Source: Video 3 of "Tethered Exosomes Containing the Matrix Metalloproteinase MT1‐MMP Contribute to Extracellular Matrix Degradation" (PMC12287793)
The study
The authors work with MDA-MB-231 human triple-negative breast cancer cells. They study how the transmembrane matrix protease MT1-MMP is trafficked through endosomes and released on extracellular vesicles, and test whether the surface protein tetherin (gene Bst-2) influences this.

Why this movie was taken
It compares a wild-type cell line (left, "WT") with a CRISPR tetherin knockout (right, "Bst-2 KO"). Cells were transfected with MT1-MMP tagged with pHluorin, a pH-sensitive fluorescent protein that is dim in acidic compartments and bright at neutral pH, as outside the cell. Live TIRF microscopy, which shows only a thin layer next to the coverslip, in culture medium at 37°C; greyscale is the pHluorin signal. The methods give 2 or 3 images per second for about 2 min; the printed clock runs from 00:00:00 to 00:02:11 (read as h:min:s). Scale bar 10 µm. Yellow circles are added annotations; the text does not say what they mark, but probably events picked by the authors.

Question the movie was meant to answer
Do local changes in MT1-MMP-pHluorin signal at the cell surface differ in number or duration between cells with and without tetherin?

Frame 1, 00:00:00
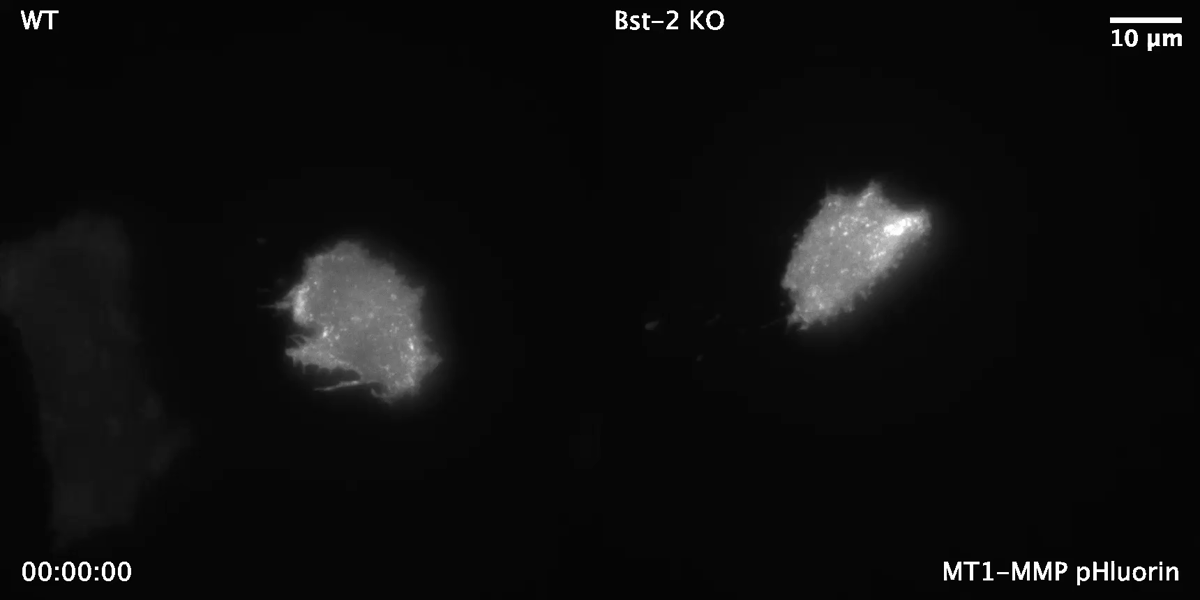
Both cells already carry a substantial surface pool of MT1-MMP, the membrane-anchored protease that cancer cells use to cut matrix. In other work, MT1-MMP is endocytosed from the plasma membrane and passes through endosomes, from which it can be recycled, degraded or sorted onto intraluminal vesicles. When such an endosome fuses with the surface, it delivers protease to the membrane and may release the vesicles as exosomes. The pHluorin tag is dimmed in acidic endosomes, so a fusion should appear as a sudden local brightening, fading as protein diffuses, is re-internalised or leaves on vesicles. Tetherin can anchor released vesicles to the cell, so its loss might shorten the signals, or change their number if it also affects trafficking.

At this moment the diffuse glow across each adherent footprint probably reports MT1-MMP in the basal membrane, with puncta that could be surface clusters, attached vesicles or near-neutral endosomes. Both cells concentrate signal near parts of their edge, and the wild-type cell extends thin, labelled protrusions or retraction fibres. Its dim neighbour probably expresses little construct. Faint specks lie outside both cells, and the knockout cell trails a thin labelled fibre from the end opposite its bright corner with further remnants farther out, so membrane left by retraction is at least as likely as shed vesicles. One still frame cannot identify fusion, and brightness differences between two transfected cells say little about tetherin.

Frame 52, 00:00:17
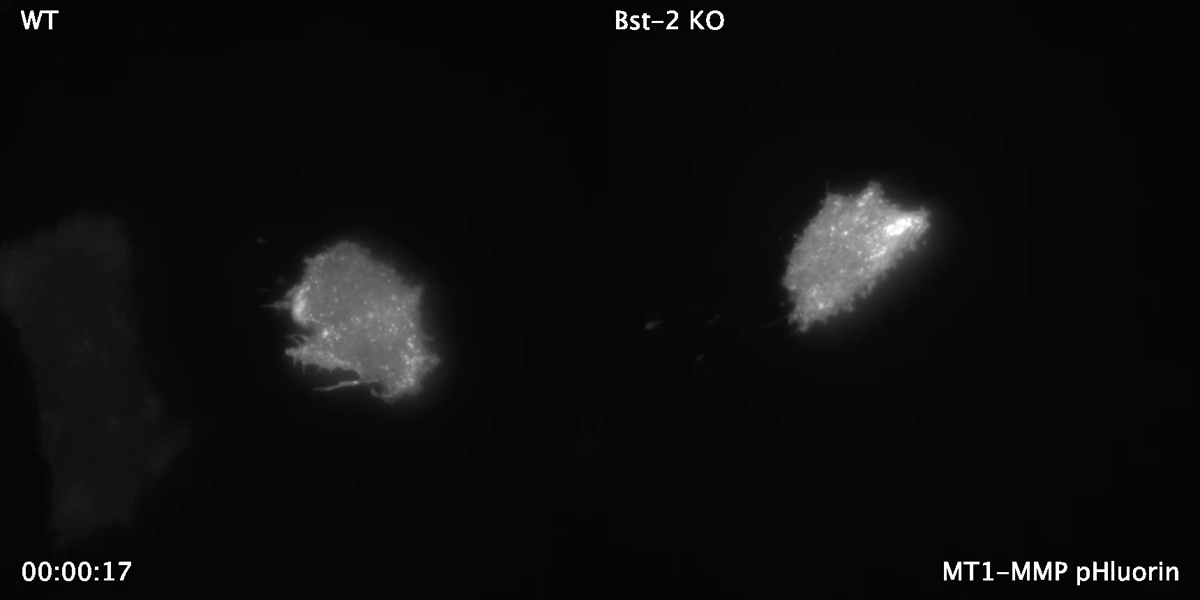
Both cells hold their surface pool of MT1-MMP nearly steady over these 17 seconds, while the small puncta within it turn over. The wild-type cell gives one candidate delivery: in the puncta-poor part of its body, an already faint punctum doubles its contrast between successive images at about 0:08, holds for some three seconds and falls back by about 0:12. So abrupt a rise and so quick a fade fit an endosome fusing beside existing surface protease, although a near-neutral endosome dipping into the TIRF layer would look similar. By contrast, a bright spot near the edge opposite the main patch loses about a third of its contrast gradually, which could reflect re-internalisation into an acidifying compartment, dispersal in the membrane or movement out of the TIRF layer.

The larger edge accumulations persist in both cells and the outlines barely move, so these are probably stable membrane-rich or folded regions rather than single delivery events. The specks and trailing fibre beyond the knockout cell also stay put, which favours material stuck to the substrate over freely drifting vesicles. Nothing yet separates the two genotypes.

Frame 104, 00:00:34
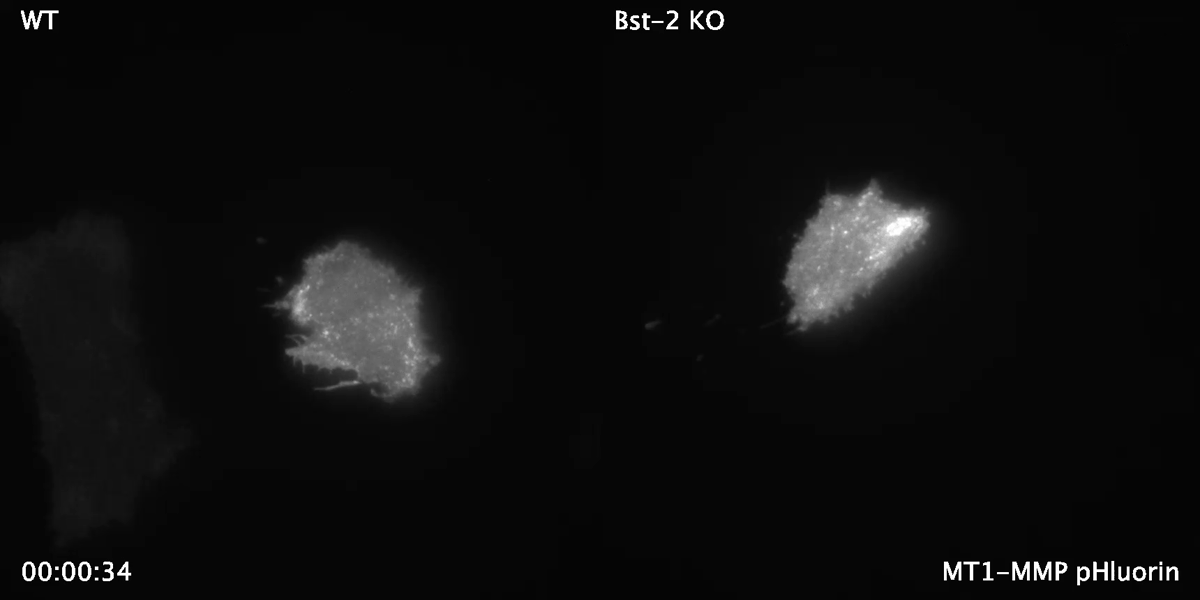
The wild-type cell is slowly remodelling its largest edge accumulation of MT1-MMP. The patch beside the thin protrusions loses intensity and splits into streaks and smaller spots. The diffuse pool also dims by a few percent, as does the weakly labelled neighbour, so part of the loss is probably bleaching; the patch still loses roughly 15% of its excess after allowing for that shared decline. A gradual extra loss confined to one margin fits a membrane fold flattening or lifting out of the TIRF layer, though lateral dispersal or endocytosis into acidifying compartments could contribute. My earlier reading of these edge patches as stable therefore needs softening, at least for this cell.

In the knockout cell, the corner accumulation persists and becomes somewhat more compact and brighter, which could reflect local membrane folding, closer contact with the coverslip or added protease. In the body of this cell, away from the corner, a short streak appears within about a second at 0:30 and is still there at 0:34. Its shape fits a tubular endosome fusing or settling next to the membrane, and without a decay the two cannot be told apart. These opposite edge trends in single cells probably reflect local membrane behaviour and cannot be assigned to tetherin.

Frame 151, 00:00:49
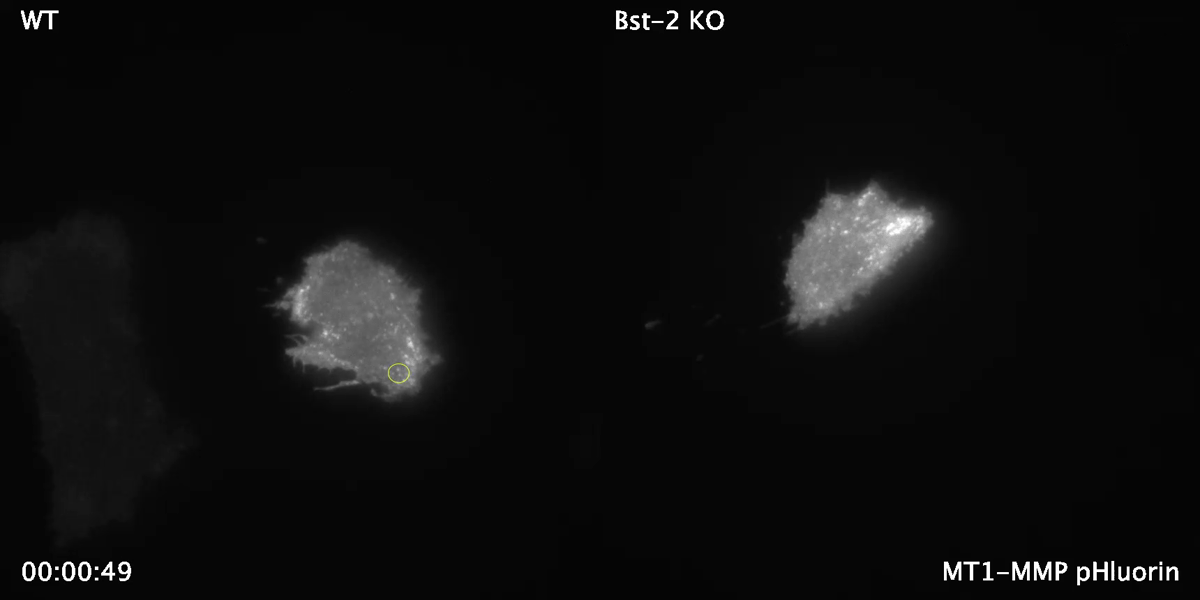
Both cells probably deliver MT1-MMP to the basal surface in this interval. In the knockout cell, a punctum near the end opposite the bright corner appears between successive images at 0:40, halves in some three to four seconds and is almost gone by 0:46. In the puncta-poor part of the wild-type body, another appears just as abruptly at about 0:42 and halves in about three seconds, leaving a weak remnant. A sudden point-like rise followed by a gradual fade is what fusion should produce when pHluorin is neutralised and protease then disperses, though neither site is marked.

The authors instead circle a wild-type site near the puncta-rich margin from 0:44. A punctum at the centre of the mark rises within about a second at 0:45, and a faint one beside it steps up at 0:46; both are still present at 0:49. Signal lasting seconds would fit protease held in a cluster or on vesicles that tetherin keeps attached, but a near-neutral endosome settling in the TIRF layer remains possible.

The knockout corner accumulation loosens into streaks and spots from about 0:40, reversing the earlier compaction, which favours membrane rearrangement or changing contact over steady delivery.

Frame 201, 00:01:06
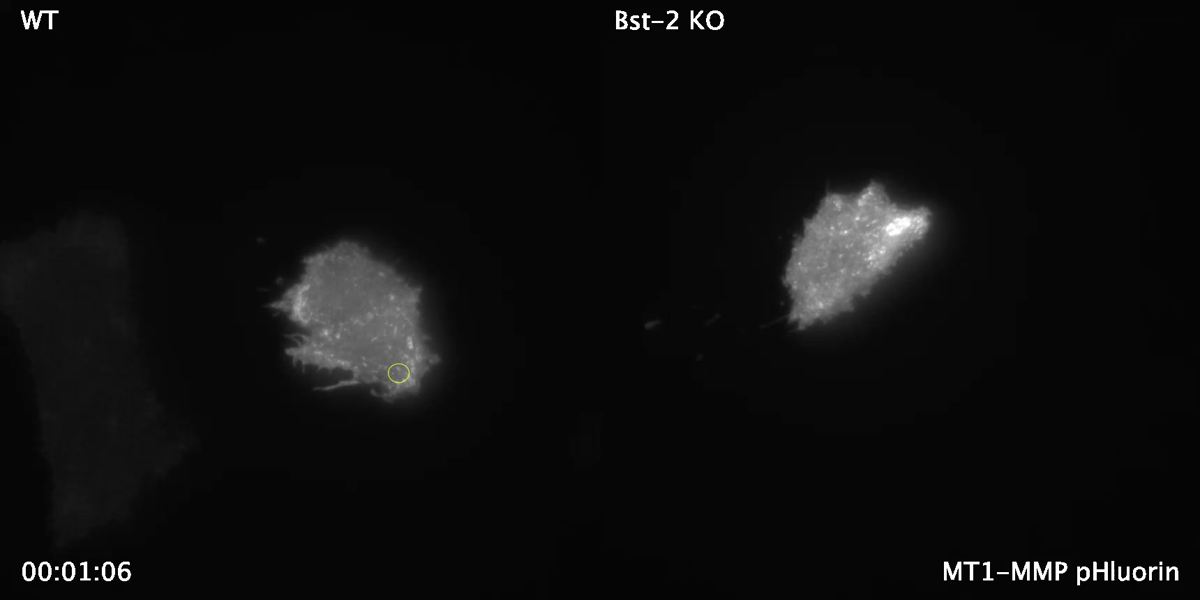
The wild-type cell keeps MT1-MMP concentrated at the marked site for most of these 17 seconds and then loses the central punctum. That spot holds its contrast until about 1:01 and fades to background by about 1:03, some 18 seconds after it appeared, while its brighter neighbour inside the same mark persists at 1:06. In other cells, pHluorin signals from the membrane protein VAMP2 last about two seconds after fusion [PMC5839777], so this protease was probably confined, perhaps in a surface cluster or on vesicles held by tetherin. Its loss within about two seconds fits release or re-internalisation of the packet, or departure of a near-neutral endosome, better than slow bleaching.

The knockout cell shows an unmarked brief signal near the margin away from its corner: a punctum rises at about 0:50 and is gone by about 0:53. This could be a short-lived delivery or a passing endosome. The corner signal gathers back into compact bright spots, so that accumulation fluctuates reversibly, as expected of a moving membrane fold or changing adhesion. With no site marked in this cell yet, event durations cannot be compared between genotypes.

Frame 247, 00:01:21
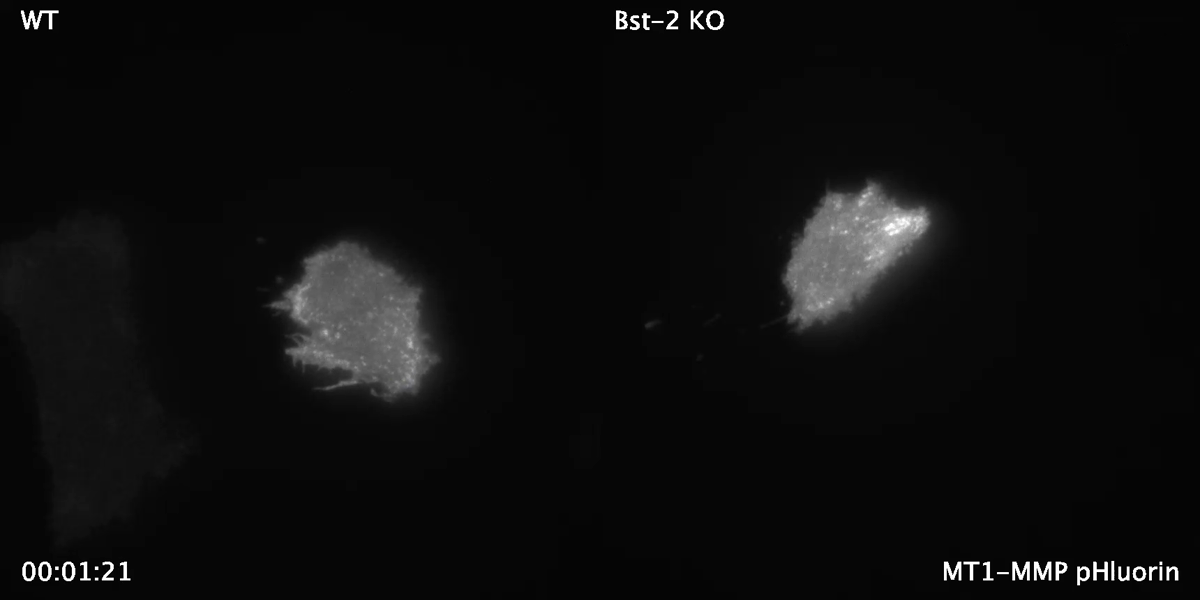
The wild-type cell gives up the rest of the MT1-MMP at its marked site. The authors' mark ends at 1:07, about three seconds after the central punctum had gone, and the brighter punctum beside it falls to background between about 1:12 and 1:14, roughly 27 seconds after it brightened. Two neighbouring packets therefore stayed confined for about 18 and 27 seconds, and each disappeared within a few seconds, so the mark's length is only a rough guide to how long protease remained.

The knockout cell gains a bright punctum at the edge of the end opposite its corner at 1:12. It rises within about a second and is still bright at 1:21, so a lasting signal also occurs without tetherin. Fusion followed by confinement in a cluster would fit, as would a near-neutral endosome settling there.

The knockout corner pool loosens only modestly by 1:21, with gaps inside the bright patch and short streaks running back into the cell, while spots along the adjoining margin, already present at 1:06, weaken. Part of this change is a brief dip in the whole cell's brightness. The gradual, elongated pattern still fits ruffles or folds reorganising better than endosome fusion, which should start abruptly at a point.

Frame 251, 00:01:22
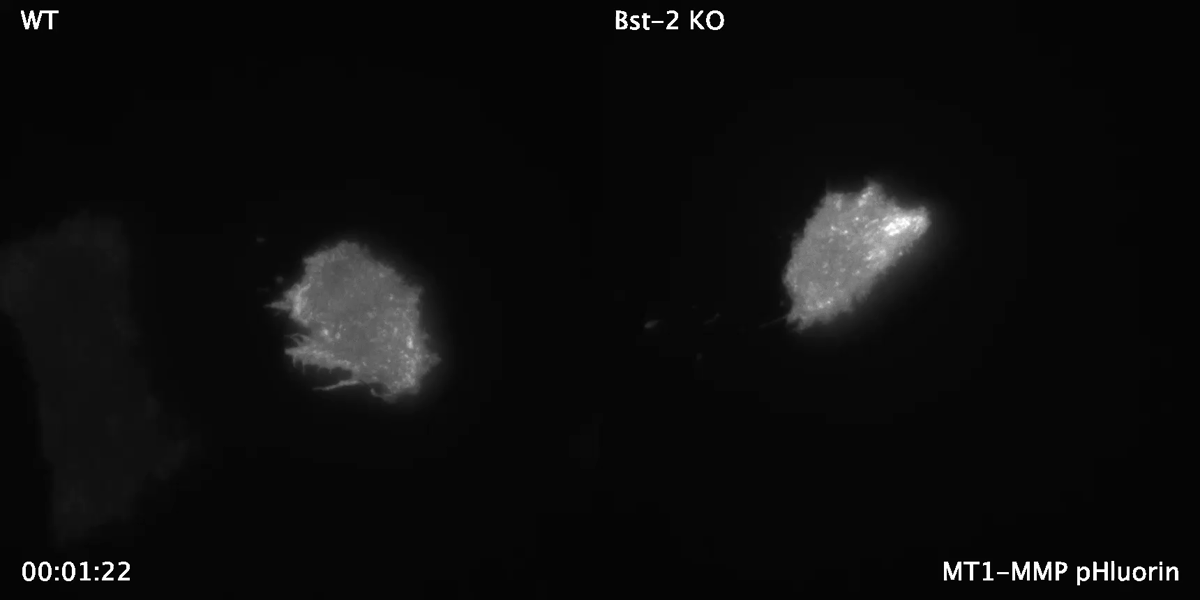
The knockout cell briefly links two standing MT1-MMP puncta at an interior site, away from its corner pool. Both puncta were already bright at 1:21; at 1:22 a thin line of signal appears between them from one image to the next and is still visible, slightly weaker, at the end of this interval. A second faint spot beside them sharpens into a short streak at the same time. In other work, MT1-MMP endosomes extend tubules that take part in its exocytosis, so a tubule neutralising its lumen on fusion could give an elongated rather than round signal. A near-neutral tubule sliding into the TIRF layer would look much the same, and the authors have not marked the site.

The whole cell recovers a few percent in brightness during this second, which makes many interior spots look sharper together, so only the new link stands out as a local change. The corner pool and the wild-type cell barely change. Whether the link spreads and fades, persists or moves away should help separate fusion from transport; its duration cannot yet be compared between genotypes.

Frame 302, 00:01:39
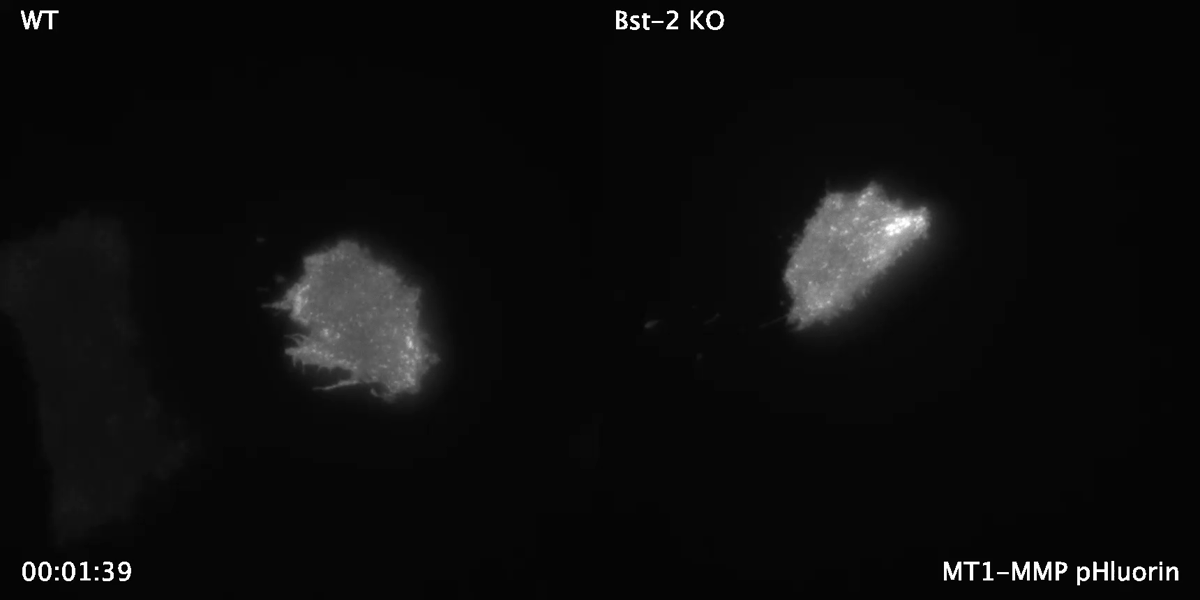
The knockout cell loses the link between its interior puncta within about a second and then adds MT1-MMP elsewhere. The link fades by about 1:24 while the two puncta it joined persist until about 1:35, so either protease dispersed after a small fusion or a tubule left the TIRF layer. At 1:23 a new punctum appears abruptly near the margin away from the corner and is still bright at 1:39. Sixteen seconds of confinement in a cell without tetherin suggests a surface cluster, an incompletely flattened fusion site or a settled endosome rather than tetherin-held vesicles. At 1:35 another short signal appears beside the earlier pair and disappears in about two seconds, too briefly to tell a fusion from a passing endosome.

The corner pool stays compact once the brief whole-cell brightness dip has recovered, with only slight changes in its streaks, so it is not cycling regularly. Its outline is nearly fixed, as expected of folds or adhesions holding membrane near the coverslip.

The wild-type cell holds its margin clusters and protrusions nearly steady while its small puncta flicker. With no marked event in either cell here, genotype durations remain uncompared.

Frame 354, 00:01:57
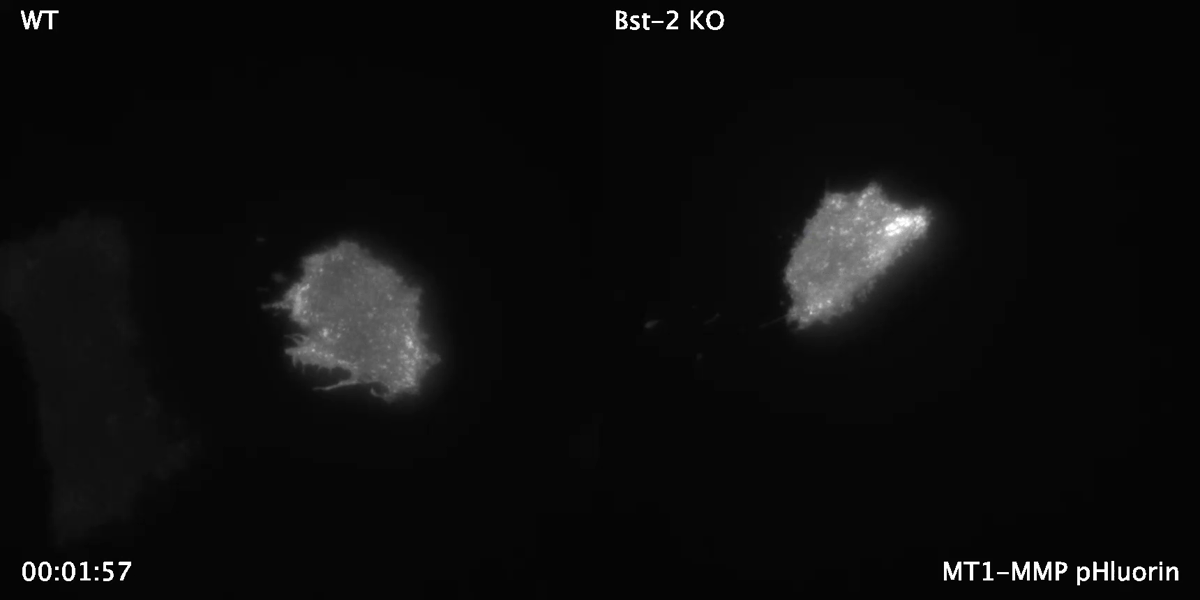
The knockout cell probably delivers several small packets of MT1-MMP to its basal surface, one of them marked by the authors. At 1:45 an unmarked punctum near the end opposite the corner appears between successive images and fades smoothly, halving in about three seconds, as expected of fusion followed by dispersal. The marked punctum, near the margin away from the corner, appears just as abruptly at 1:48, keeps constant brightness for under three seconds and then drops to near background within about a second; the mark spans 1:47 to 1:51. A plateau with an abrupt end is unlike simple diffusion, and fits vesicles leaving together, a transient fusion pore that closes and lets the lumen re-acidify, or a near-neutral endosome visiting the TIRF layer. At 1:49 a third spot brightens at the edge of the opposite end and holds for roughly ten seconds before a weaker remnant remains at 1:57.

The wild-type cell is not idle: a punctum appears in its puncta-poor body at about 1:41 and is still there at 1:57. Long signals in both genotypes mean that the short marked one cannot be assigned to missing tetherin.

The knockout corner pool begins to extend toward the corner tip.

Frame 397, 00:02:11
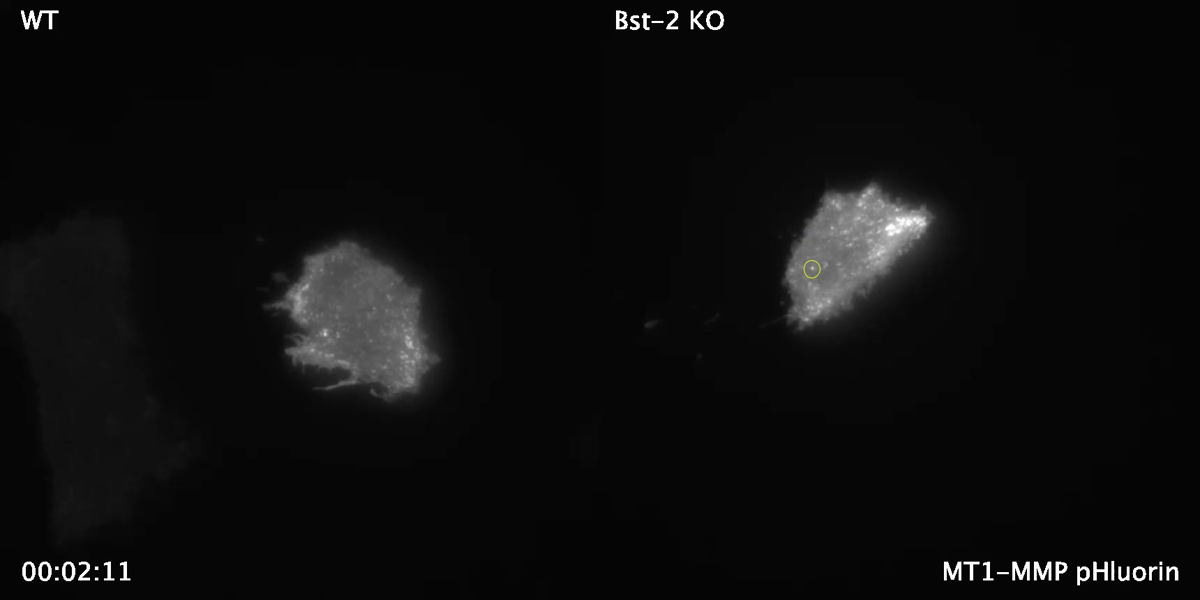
The knockout cell probably delivers another small packet of MT1-MMP to its basal surface, again in the region away from the bright corner. The authors' new mark appears at 2:05, and inside it a punctum goes from undetectable to full brightness in under a second at 2:06. So fast an onset at a single point fits pHluorin being unmasked by fusion, although a near-neutral endosome entering the TIRF layer could look the same. The punctum stays compact and loses only about a fifth of its contrast by 2:11, so protease remains confined for about five seconds even without tetherin, perhaps in a surface cluster or a fusion site that has not fully flattened. The recording ends before this signal disappears, so its full duration is unknown.

The knockout cell also redistributes its corner pool. By about 2:04 the patch has stretched into an arm reaching the corner tip, leaving a separate compact spot at its inner end. This slow extension fits a fold or ruffle reorganising along the edge better than delivery at a point.

The wild-type cell changes little. Two marked events in the knockout against one in the wild type are too few to show a tetherin effect on number or duration.

